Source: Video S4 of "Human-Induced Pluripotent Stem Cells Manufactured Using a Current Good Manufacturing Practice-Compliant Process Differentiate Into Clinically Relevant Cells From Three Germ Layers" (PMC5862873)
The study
The authors take two human iPSC lines made from cord blood CD34+ cells, LiPSC-18R and LiPSC-ER2.2, put them through directed differentiation protocols towards cardiac, neural and endoderm cells, and test what they become.

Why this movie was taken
It shows line LiPSC-18R on day 14 of the cardiac protocol. Cells were grown as a flat (2D) culture on L7 matrix to near confluency, treated with the GSK3 inhibitor CHIR99021 to activate Wnt signalling (days 0-2; 6 µM in the basic protocol, dose for this movie not stated), then with the Wnt inhibitor Wnt-C59 (days 2-4), then kept in cardiac differentiation medium. Single panel, live, transmitted light on an inverted microscope; no fluorescent marker, and the colours report nothing specific. The pale patch at top left is unlabelled. No clock or scale bar; frame interval not stated. Many of the 1487 frames are repeats (about 200 distinct).

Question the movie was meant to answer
Do cells in this day 14 culture show any spontaneous movement, and if so where and with what timing?

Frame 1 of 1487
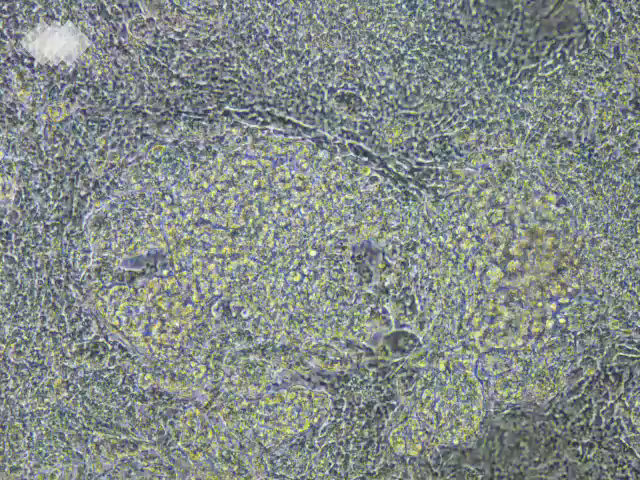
By day 14 this iPSC culture has become a crowded, uneven tissue, and a single frame cannot yet tell us whether any of it contracts. The differentiation protocol copies embryonic signalling: GSK3 inhibition stabilises β-catenin and pushes pluripotent cells toward mesoderm, then Wnt-C59 blocks Porcupine, so cells stop secreting Wnts and mesoderm can turn cardiac. In other human iPSC cultures, beating usually starts at around days 7-12. Immature cardiomyocytes depolarise by themselves, calcium enters and triggers further release from the sarcoplasmic reticulum, sarcomeres shorten, and gap junctions pass the excitation to neighbours. The movie therefore tests for rhythmic shortening, and whether it is confined to islands or shared across the sheet.

Here the cells have closed into a confluent layer with almost no bare substrate. Broad mounds of rounded, refractile cells, probably several layers thick, are set within a finer-textured sheet, with a few small smooth gaps or cavities among them. Along one mound's border, cells line up in a long ridge, suggesting tension or a boundary between populations. Without a marker, neither the mounds nor the sheet can be called cardiac; stromal or other mesodermal cells could look similar. Only repeated, local displacement that returns to its start would point to cardiomyocytes.

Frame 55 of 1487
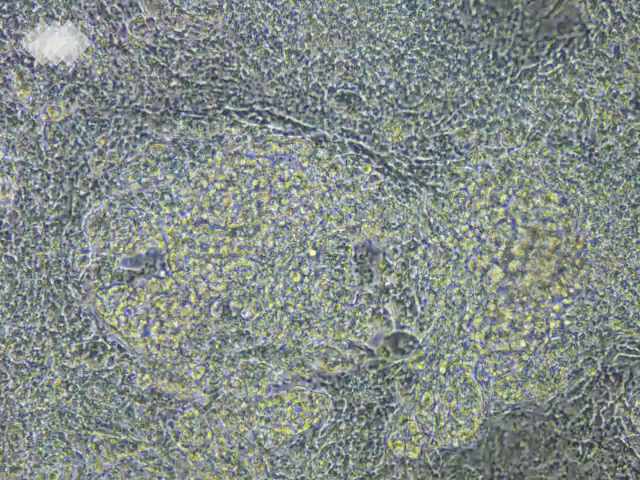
The culture is relaxing from a contraction that was already under way when the recording began. Over the first 40 or so frames the cells of both mounds, the large one and the one beyond the central gaps, move outward from their centres and then stop. The central gap swings back from the large mound, the ridge returns toward the surrounding sheet, and the far mound's lower margin travels furthest, roughly half a cell diameter. Most of the return is complete by frame 25, and what remains is a slow tail.

A fast return followed by a slow one fits muscle-like relaxation: calcium is pumped back into the sarcoplasmic reticulum and out of the cell, cross-bridges detach, and stretched matrix and neighbouring cells pull the tissue back. Two-phase relaxation is also seen in other human iPSC cardiomyocyte sheets (PMC7511828). The flat sheet above the ridge hardly moves, so the whole field is not shifting or losing focus. One return does not yet show rhythm, and without a marker the cells are probably, not certainly, cardiomyocytes.

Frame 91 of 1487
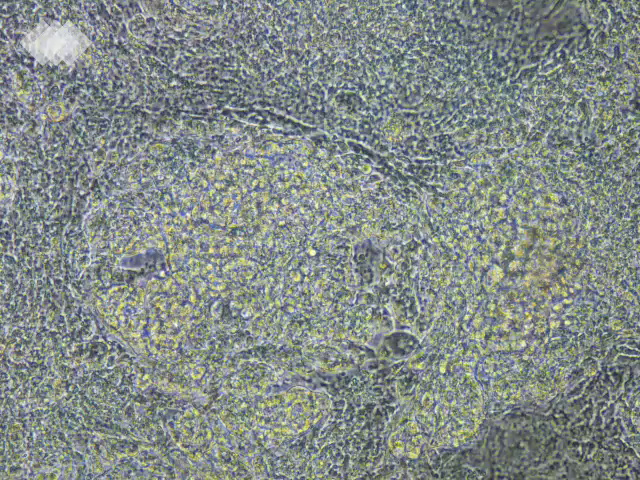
The tissue has finished relaxing and is now at rest. The mounds, ridge and gaps keep their positions to within a small fraction of a cell diameter, and only the last trace of the slow recoil is left. In cardiomyocytes this would be diastole: calcium in the cytosol is low, few cross-bridges are attached, and the membrane drifts slowly toward threshold.

At the end of the interval the cells around the central gaps suddenly look crisper and the lower cavity rounder. That is not a pull on its walls: fine texture sharpens across the mounds and the sheet together in one step, while the cavity walls stay where they were. It is a refresh of the video compression, so it says nothing about force. The resting shape is therefore the useful baseline here. Tissue that relaxed fully and then held still has probably been restored by elastic matrix and neighbours rather than remodelled, because remodelling would have left a lasting displacement.

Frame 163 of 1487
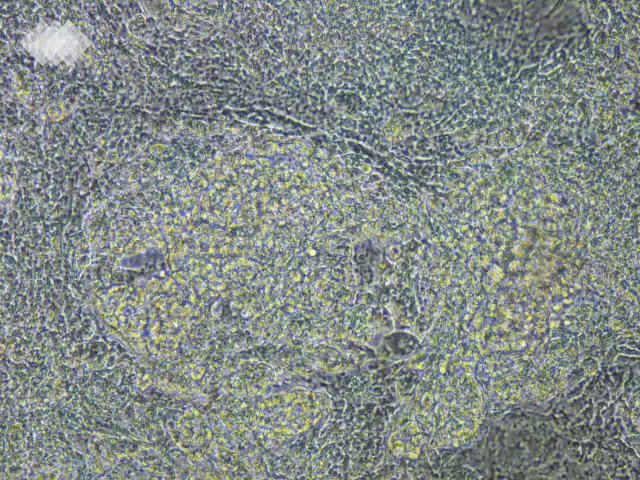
The culture stays at rest for the whole interval. Cells in both mounds, the cavity walls, the central gaps, the ridge and the surrounding sheet all hold still throughout, so no beat is hidden between matching end views. The pause follows directly on the relaxation seen at the start.

A long quiet period between contractions is what spontaneously active immature cardiomyocytes would show. Sarcomeres are relaxed, calcium stores have refilled, and the membrane probably depolarises slowly until a few cells reach threshold and excite their neighbours through gap junctions. None of that electrical activity can be seen here. The stillness does show that the mounds carry no slow, continuous shortening at rest, which would be expected if stromal cells were steadily compacting the tissue. With only one relaxation and one pause recorded, there is still no interval to measure.

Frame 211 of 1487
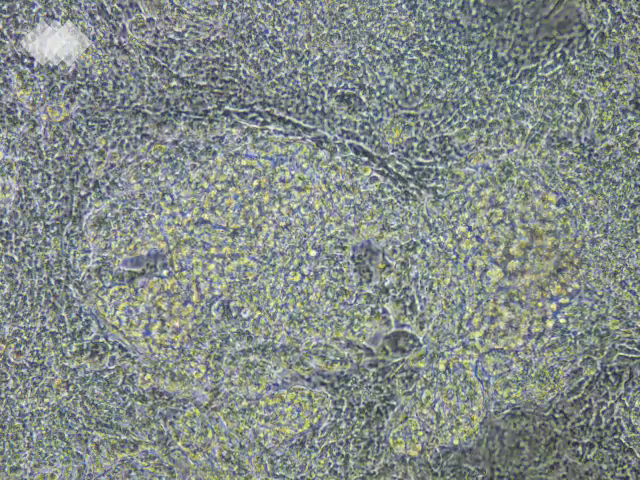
The culture contracts. Movement begins near frame 168, reaches half its size by about 179 and is complete by about 200. The cells converge on two centres, one inside the large mound and one toward the inner part of the mound beyond the central gaps. By frame 211 relaxation has only just begun. The far mound leads by about five frames, close to one distinct image, so excitation probably reaches it slightly earlier. A locally faster twitch could look the same.

The mounds shorten while their surroundings are stretched: tissue at the end of the ridge nearest the far mound is drawn toward them, the central gap is dragged toward the large mound, and the lower cavity is pulled about 3% wider and slightly flatter. The bright cell stays almost still because it sits near a centre of convergence, not because its mound is quiet. Near-simultaneous shortening of both mounds fits cardiomyocytes joined by gap junctions, with calcium entry driving the sarcomeres. Slower actomyosin tension would be less likely to switch on this abruptly. The sheet above the ridge barely moves, so this is not a stage shift.

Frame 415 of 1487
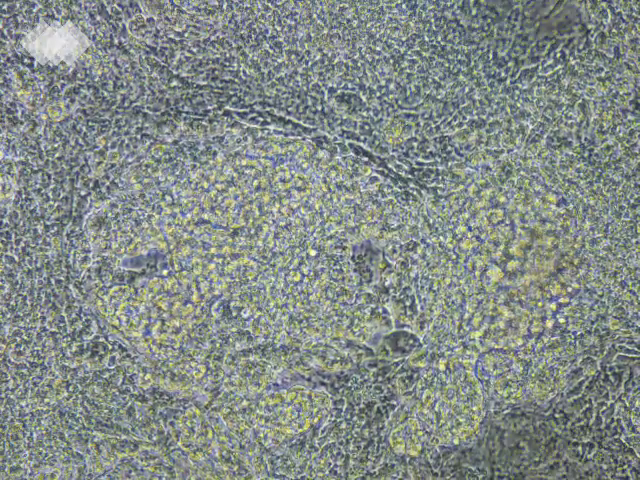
The culture completes one full contraction cycle and enters the next. Both mounds relax after frame 211, with most of the return finished by about 260, then stay at rest until about 380. They then contract again and are near full shortening at frame 415. The two onsets, timed at half-contraction, are about 212 frames apart.

The second contraction repeats the first almost exactly: cells converge on the same two centres, the central gap is drawn toward the large mound, the cavity widens, and the far mound again leads by a few frames. Return to rest followed by the same inward pull is what a loose drift or focus change would not give. It fits cardiomyocytes that fire spontaneously, shorten together and are pulled back by elastic tissue as calcium is cleared. Contraction takes about 20 frames and relaxation nearer 40. The slower return probably reflects the time needed to remove calcium and for cross-bridges to detach, perhaps with slow tissue recoil.

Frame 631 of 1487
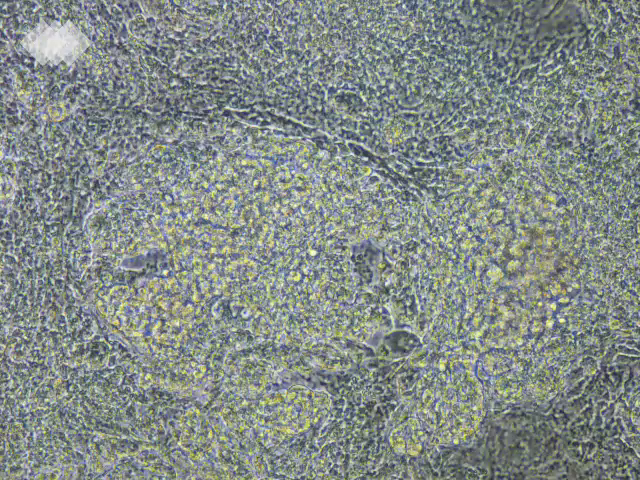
The culture relaxes, rests and contracts a third time, and frame 631 is at full shortening. The mounds return after frame 415, are largely recovered by about 470 and start to pull in again near 600. The onset follows the previous one by about 216 frames, close to the earlier interval of 212, so the movement is now clearly rhythmic.

The pull has the same size and pattern as before, so the tissue is neither fatiguing nor being stretched permanently: elastic matrix and neighbours restore every position between contractions. The central gap and cavity are carried along each time, and the cavity is again slightly wider at the height of contraction. Similar views at frames 211, 415 and 631 show similar phases of three separate beats, not a lasting shape. A steady interval with both mounds moving together suggests one dominant pacemaker group driving coupled tissue, though two areas that happen to share a rhythm cannot be ruled out without an electrical recording.

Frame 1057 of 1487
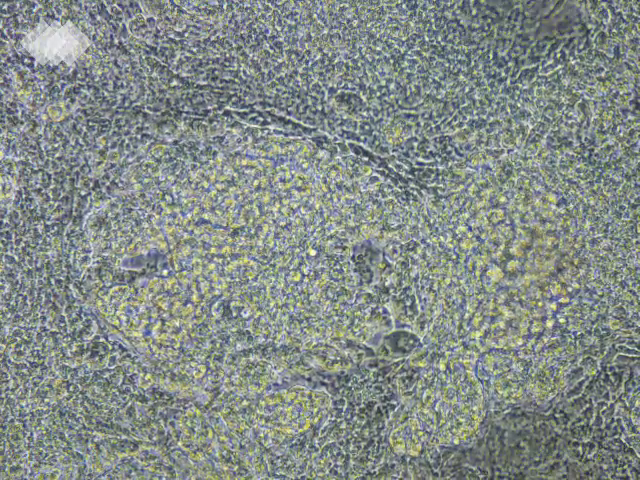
The culture keeps beating at an unchanged pace. After frame 631 it relaxes, completes another beat that peaks near 847, relaxes and rests again, and by frame 1057 is almost fully contracted once more. Both new onsets come about 216 frames after the one before, matching the previous interval.

The same two mounds shorten toward the same centres to the same extent, with the far mound leading by a few frames every time. A repeated lead in one place argues that excitation keeps starting on or near that side, rather than at random sites. In other human iPSC cardiomyocyte sheets, however, contraction can begin at several sites even when excitation travels one way (PMC7511828), so the order of movement alone does not locate the pacemaker. The flat sheet above the ridge and the smooth area outside the far mound still hardly move. They may be non-contractile, or anchored too firmly to shift. Every beat ends in full return, so the tissue is behaving elastically.

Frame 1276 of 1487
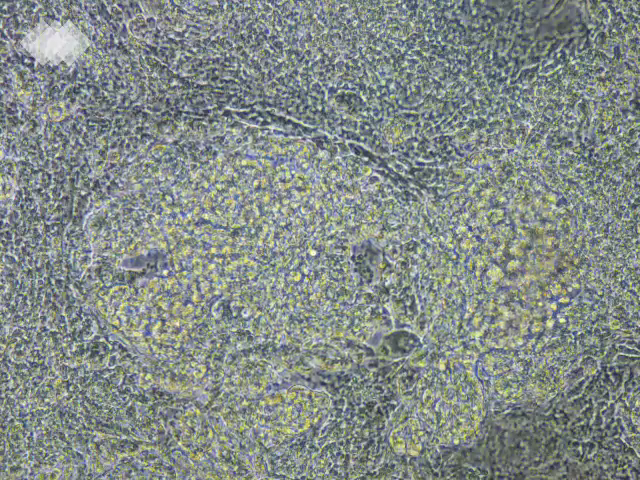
The culture relaxes from its beat, rests and contracts again, reaching full shortening at frame 1276. This onset comes about 207 frames after the last, a little sooner than the 212-216 before it. The difference is only one or two distinct images, so it may be ordinary beat-to-beat variation or the coarse timing of the recording, and it is not evidence that the rhythm is speeding up.

The contraction itself is unchanged: both mounds pull inward, the central gap moves toward the large mound, the cavity widens slightly, and the ridge's end nearest the far mound is drawn in. Constant size over successive beats suggests that calcium release and the force it produces recover fully during each rest. The pale pocket beside the cavity does not take part. It appears and fades abruptly, in step with compression refreshes and without following contraction or rest, so it should not be read as a fold in the wall or a local pull.

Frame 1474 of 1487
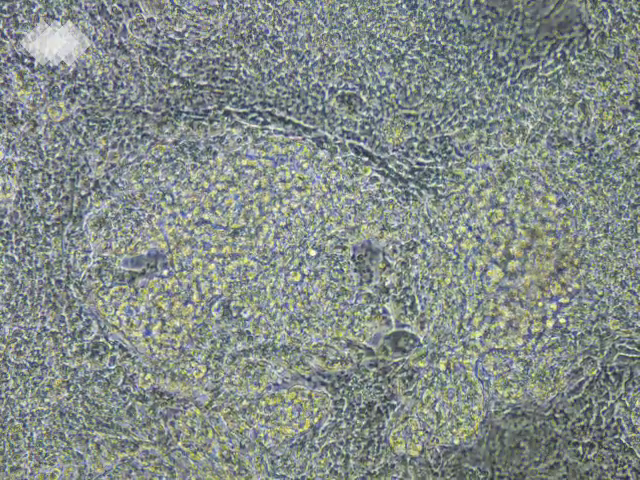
The culture relaxes, rests and begins another contraction, and frame 1474 catches it almost fully shortened. The mounds return after frame 1276, stay quiet until about 1450, then pull in again; the half-contraction point is near 1461, about 215 frames after the previous one. The beat is therefore still regular at the end of the record.

The pull again spans both mounds, with the central gap and cavity carried between them, so the moving tissue is far larger than the cavity wall alone. The far mound's lower margin shows the largest displacement, probably because little shortening tissue opposes the pull from its outer side. The pale pocket fades between frames 1342 and 1375, while the tissue is at rest and its walls are still, which confirms that it is a rendering change. Spontaneous, rhythmic shortening that returns fully each time is best explained by electrically coupled immature cardiomyocytes, although without a marker their identity is inferred from how they move.

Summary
The culture beats. Both mounds, the large one and the one beyond the central gaps, shorten together, hold briefly, relax and rest, and this repeats to the end of the movie. The cells are probably immature cardiomyocytes that depolarise spontaneously, shorten as calcium enters, and are restored by elastic matrix and neighbours as calcium is cleared. The record opens as one contraction is relaxing, shows six complete beats, and ends with an eighth contraction almost at its height.

Frames 91 and 163 show rest; frames 211, 415, 631, 1057, 1276 and 1474 all fall at or near full contraction, which is why those views look alike. The pale pocket and the sudden sharpening of texture follow compression refreshes, not beats. The overall architecture does not change.

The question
Yes, there is spontaneous, rhythmic movement, and it is widespread. About half the field moves clearly, as cells converge on two centres, one in each mound. The far mound's lower margin moves most, roughly half a cell diameter. The central gap is dragged toward the large mound, the cavity is pulled about 3% wider, and the end of the ridge nearest the far mound is drawn in. The sheet above the ridge and the smooth area outside the far mound stay almost still, which argues against stage shift or focus change.

Half-contraction falls near frames 179, 391, 607, 823, 1039, 1246 and 1461. Intervals are 207-216 frames, about 214 on average, with no trend in timing or size. Contraction takes about 22 frames and relaxation about 42; the tissue is more than half contracted for about 53 frames, a quarter of the cycle. Without a frame interval there is no true beat rate, and without a marker no proof of cell type. In a separate study of the same line, beating began on day 7-8, spread into synchronised areas of 500 µm to a few millimetres, and the day 14 cells expressed cardiac troponin T (PMC6982271).

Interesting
First, the far mound moves and relaxes a few frames before the large one in all six complete beats. Excitation may start on that side and cross the tissue between the mounds, or the far mound may simply twitch faster. My confidence is high that the order repeats, but low for its cause, because the lead is no more than about one distinct image and mechanical order need not follow electrical order. In other human iPSC cardiomyocyte sheets, contraction began at several sites although excitation travelled one way (PMC7511828). Fast voltage or calcium imaging, with pacing from each mound, would separate these.

Second, the intervals vary by only a few percent, close to the timing step of the recording, which suggests one dominant pacemaker group. A simple looped clip is unlikely, because a slight drift of the whole field continues from beat to beat and the intervals are not identical. My confidence in the rhythm is high and in a single pacemaker moderate. A longer recording with and without the pacemaker-current blocker ivabradine would test whether that current sets the pace.

Third, relaxation is about twice as long as contraction and ends in a slow tail, while the tissue around the mounds is stretched. Slow calcium removal in immature cells or slow recoil of passive tissue could each explain the tail. My confidence is low without real time. Simultaneous calcium and motion recording would show whether calcium falls before the tissue returns; blebbistatin or mavacamten would test whether the movement needs myosin. Staining for cardiac troponin T, connexin 43 and vimentin in the same field would show which regions pull and which are pulled.

